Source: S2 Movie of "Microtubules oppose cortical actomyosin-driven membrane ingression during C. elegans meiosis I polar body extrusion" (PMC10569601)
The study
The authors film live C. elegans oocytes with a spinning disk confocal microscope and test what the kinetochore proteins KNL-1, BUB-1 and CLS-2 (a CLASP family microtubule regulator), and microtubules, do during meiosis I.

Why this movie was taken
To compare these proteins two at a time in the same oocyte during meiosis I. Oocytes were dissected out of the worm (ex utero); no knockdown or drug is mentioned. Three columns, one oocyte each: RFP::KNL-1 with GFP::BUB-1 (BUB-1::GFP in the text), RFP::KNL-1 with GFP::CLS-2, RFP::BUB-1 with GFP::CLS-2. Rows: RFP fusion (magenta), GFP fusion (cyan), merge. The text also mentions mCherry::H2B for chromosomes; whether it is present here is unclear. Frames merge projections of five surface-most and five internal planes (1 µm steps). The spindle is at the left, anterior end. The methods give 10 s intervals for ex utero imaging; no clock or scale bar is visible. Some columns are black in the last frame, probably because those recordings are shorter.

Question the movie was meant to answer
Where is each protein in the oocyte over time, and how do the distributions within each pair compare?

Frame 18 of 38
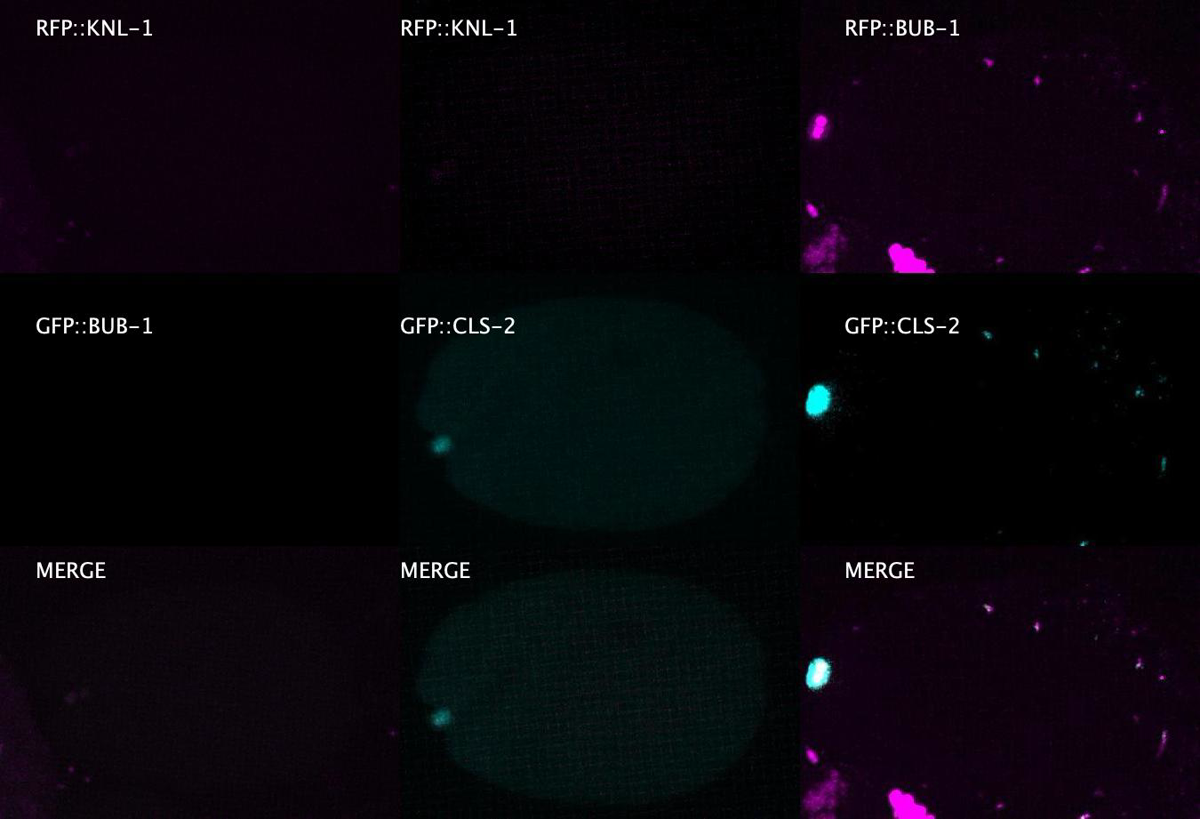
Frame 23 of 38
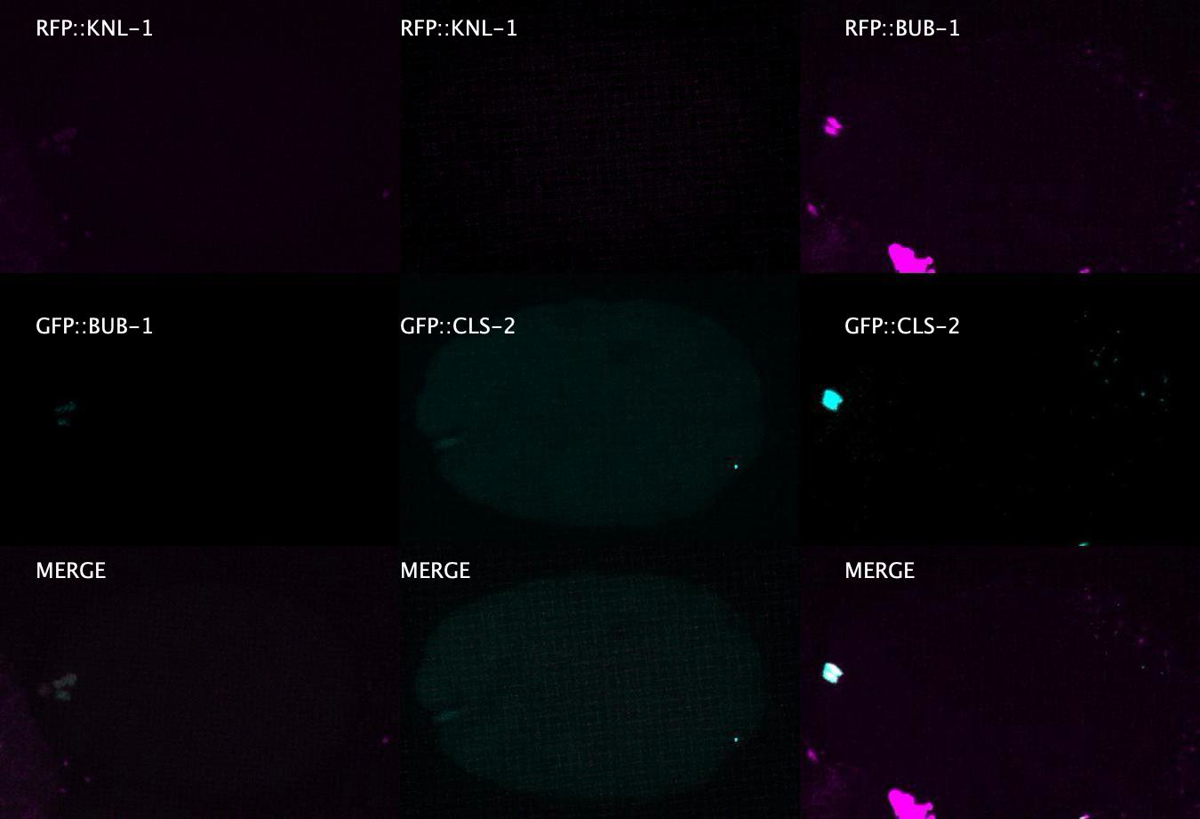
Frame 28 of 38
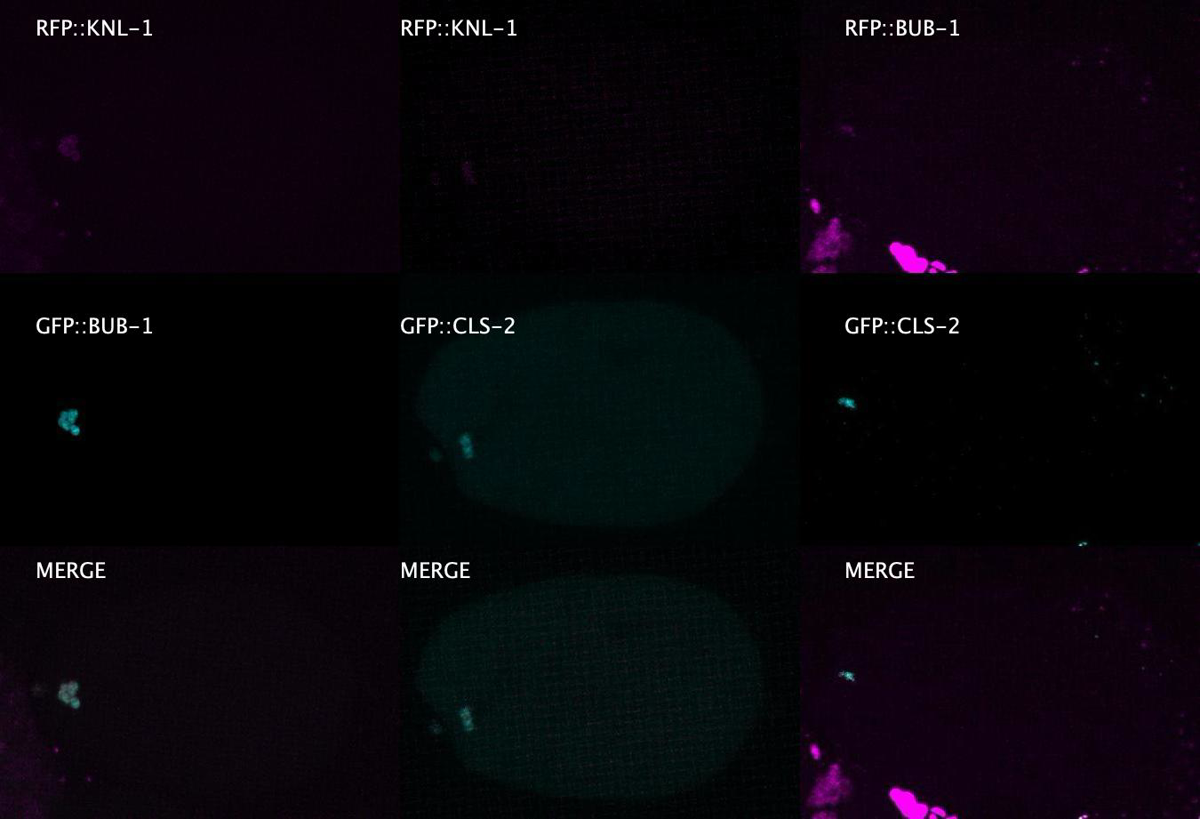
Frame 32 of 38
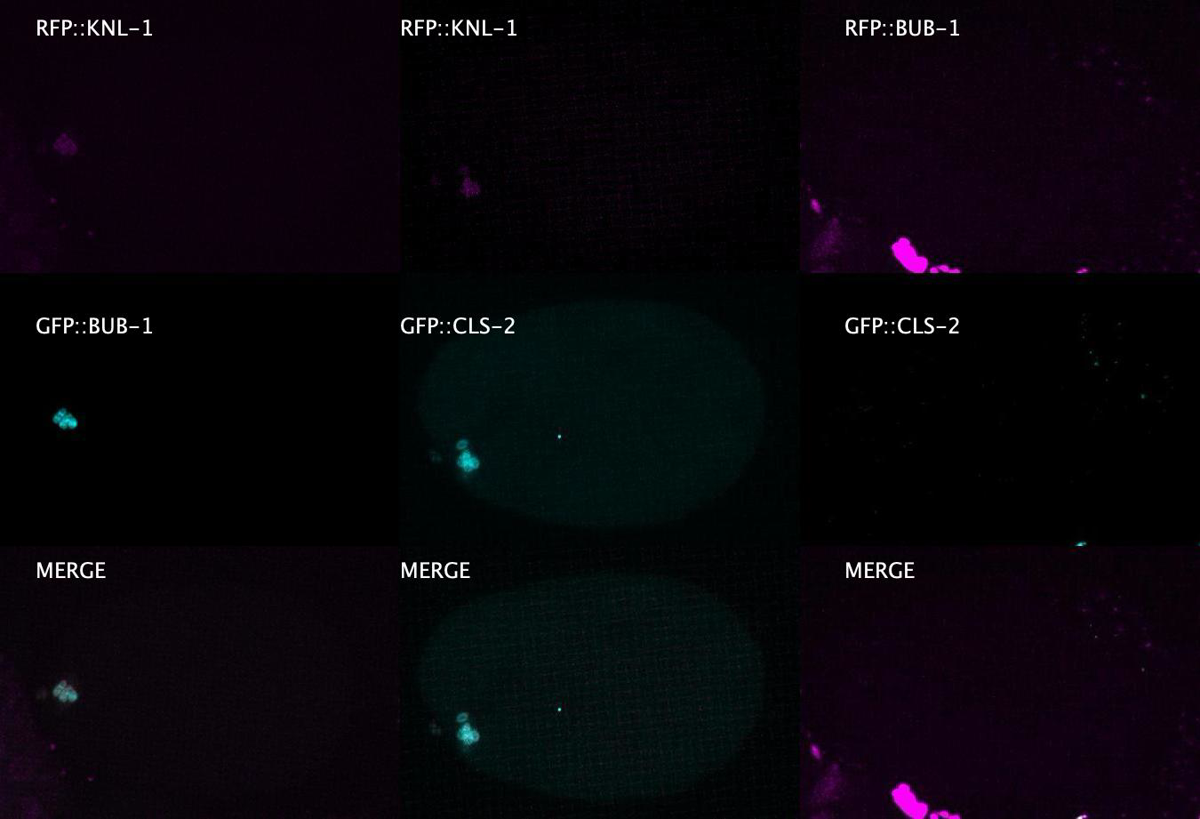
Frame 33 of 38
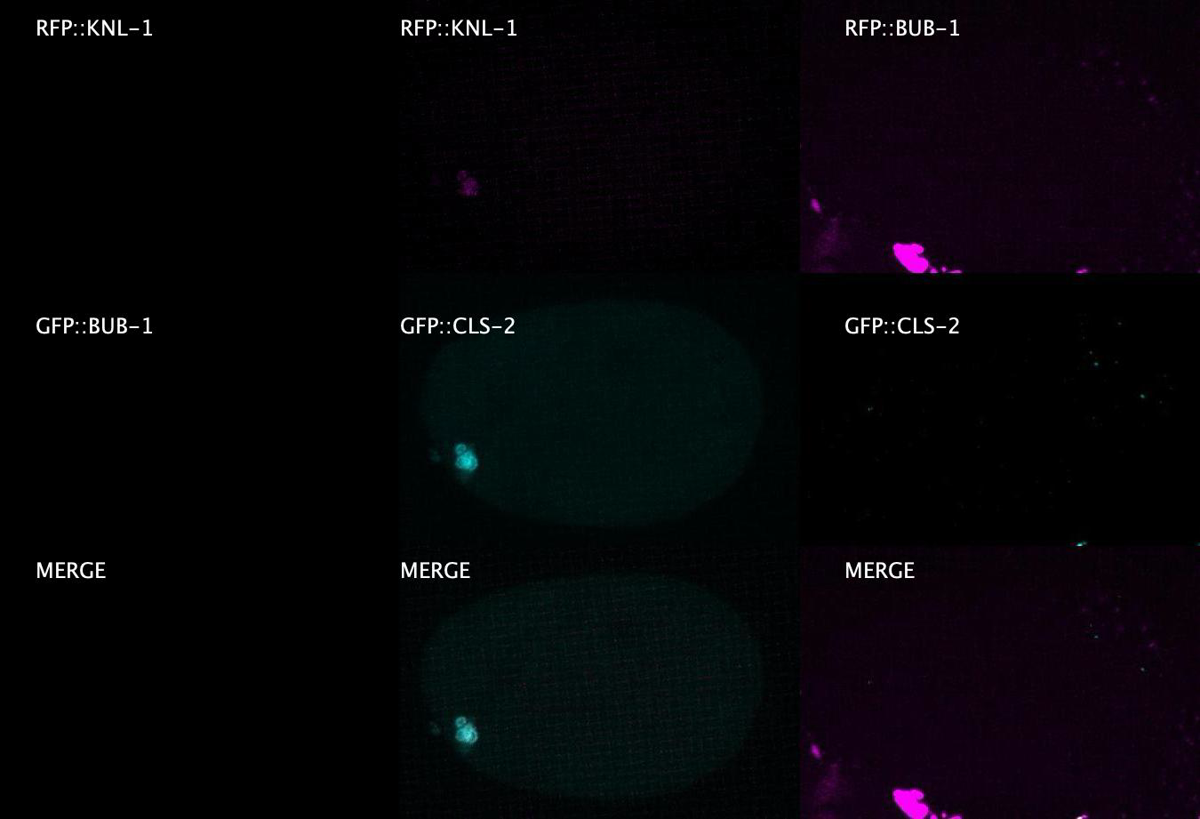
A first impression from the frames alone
The presumed polar-body set keeps KNL-1 but does not gain BUB-1, and CLS-2 diverges only after reloading starts. Seen: in the left oocyte the outer spot has KNL-1 but no clear BUB-1 from the first frames in which inner BUB-1 is detectable. In the middle oocyte inner and outer CLS-2 are both faint around frames 25-26, then only the inner one climbs. Inference: polar-body closure could cut off supply, or the docking phosphorylation on KNL-1 may not form on the outer set. The timing difference between the oocytes could separate these: an asymmetry before closure would argue for local regulation.

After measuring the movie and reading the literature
Discarded chromosomes load little; BUB-1 absence is display clipping
The chromosome set discarded in the first polar body does show BUB-1, hidden by the contrast of one panel, and in all five oocytes measured it ends far dimmer than the set kept in the egg, whichever of KNL-1, BUB-1 or CLS-2 is followed.

After the first meiotic division a C. elegans oocyte discards one chromosome set into a polar body and rebuilds kinetochores on the set it keeps. The first reader saw KNL-1 but no BUB-1 on the outer set, with CLS-2 parting only later, and hoped timing would separate lost supply from failed docking of BUB-1.

The tests that would settle cause are missing: no movie pairs a membrane marker with these proteins, and there is no FRAP or loading series in oocytes that fail extrusion.

The key contrast does not survive, in 2 of 2 BUB-1::GFP oocytes. In this movie the GFP::BUB-1 panel is clipped at black. In the unclipped merge the outer set is green in 17 of 17 frames. Leak could supply up to about half of that, since red-dominant dots have about half its green-to-red ratio, but not all. BUB-1 rises alike on both sets to frame 19 (10.2 and 10.4); then the outer stays at 11-13 while the inner reaches about 115. KNL-1 is low on the outer set too, and slightly falls. In S1 Movie, BUB-1 again appears on both sets (39/37, 43/41, 44/46) before the inner alone climbs to 251.

The CLS-2 description of the middle oocyte is right: 35/29 at frame 25, 27/40 at 26, 28/77 at 28. But each protein parts within about a frame of the inner rise, so no timing difference between oocytes is shown.

Late asymmetry is seen in 7 of 7 protein series from five oocytes. A shared early rise is seen in only 4 of 7: S1 KNL-1 lacks it, and the middle oocyte does not show it for CLS-2 or KNL-1. Outer signal also declines in some series (S1 BUB-1 48 to 40; S1 CLS-2 about 20 to 8-12, clipped), so it is not a strict plateau.

I infer that closure of the polar body cuts off supply. In one oocyte cytoplasmic GFP shows a faint link at frame 25 and a gap from 26-27, as CLS-2 parts. A changed kinase state inside the polar body is equally untested, and a local docking defect is not needed but not excluded.

The paper says the three proteins return in meiosis II, and its S1 Fig shows the asymmetry without comment. Of the other papers opened, PMC6679583 is nearest and does not compare the sets in the passages returned. What is left is a small time course of an expected asymmetry; the headline is a display artefact, so interest is low.

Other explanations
A. Local regulation, such as failed docking phosphorylation on outer KNL-1 (about 15% as a contributor). For: outer sets lacking a shared rise (3 of 7 series) do not exclude it. Against: BUB-1 is on the outer set (2 of 2) and KNL-1 itself fails to rise there (3 of 3 KNL-1 series end asymmetric), so no step downstream of KNL-1 is needed.
B. Different kinase state in the polar body after sealing (about 30%, may coexist with supply). Untested.
C. Outer set leaving the projected planes, or bleaching (about 10% as the main cause). Against: S1 projects all planes and shows the same asymmetry; inner sets rise under the same light. For: slight outer decline in some series.
D. Outer green is wholly channel leak (about 5%). Against: ratio about twice that of red-dominant dots; in S1 the BUB-1 outer signal fades to about 34 at f46 and returns to 48 at f60 over background 26, unlike a constant histone leak.
E. A real BUB-1 versus CLS-2 timing difference (about 5%). They part at f20 and f26 of different oocytes, each within about a frame of the inner rise; n = 1 oocyte each in S2, so weakly tested. In S1 CLS-2 and BUB-1 both part after several frames.

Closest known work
Nearest: PMC10569601 (source, opened). S1 Fig and S1 Movie already show the asymmetry, unremarked. Left as new: only the measured time course and its coincidence with separation in one oocyte.
PMC6679583 (opened, passages): BUB-1 and CLS-2 dynamics in C. elegans oocyte anaphase, and cites kinetochore disassembly in early anaphase I. Same proteins; no comparison of polar-body and retained sets in the passages returned.
PMC10156168 (opened, passages): BUB-1 and PLK-1 in meiosis I; no such comparison returned.
PMC10329006 (opened, passages): kinetochore function in meiosis; none returned.
PMC11651637 (abstract only): BUB-1 intensity oscillates between the two spermatocyte divisions; no polar body.
Searches cover open-access titles and abstracts only, so absence is weak evidence.

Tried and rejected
The single GFP::BUB-1 panel as a measure of absence (clipped at zero). Red-to-green leak as the whole source of outer BUB-1 (may be up to about half). H2B masks from S1 carried to the GFP row (scales appear to differ; GFP peaks used). Closure timing in the left oocyte from background (cytoplasm 6 vs outside 4-5, too weak). S3 for closure against loading (no kinetochore channel). S1 CLS-2 panel is clipped too, so its outer values are lower bounds. Spot positions at f16-19 in the left oocyte were assigned by hand from peaks.

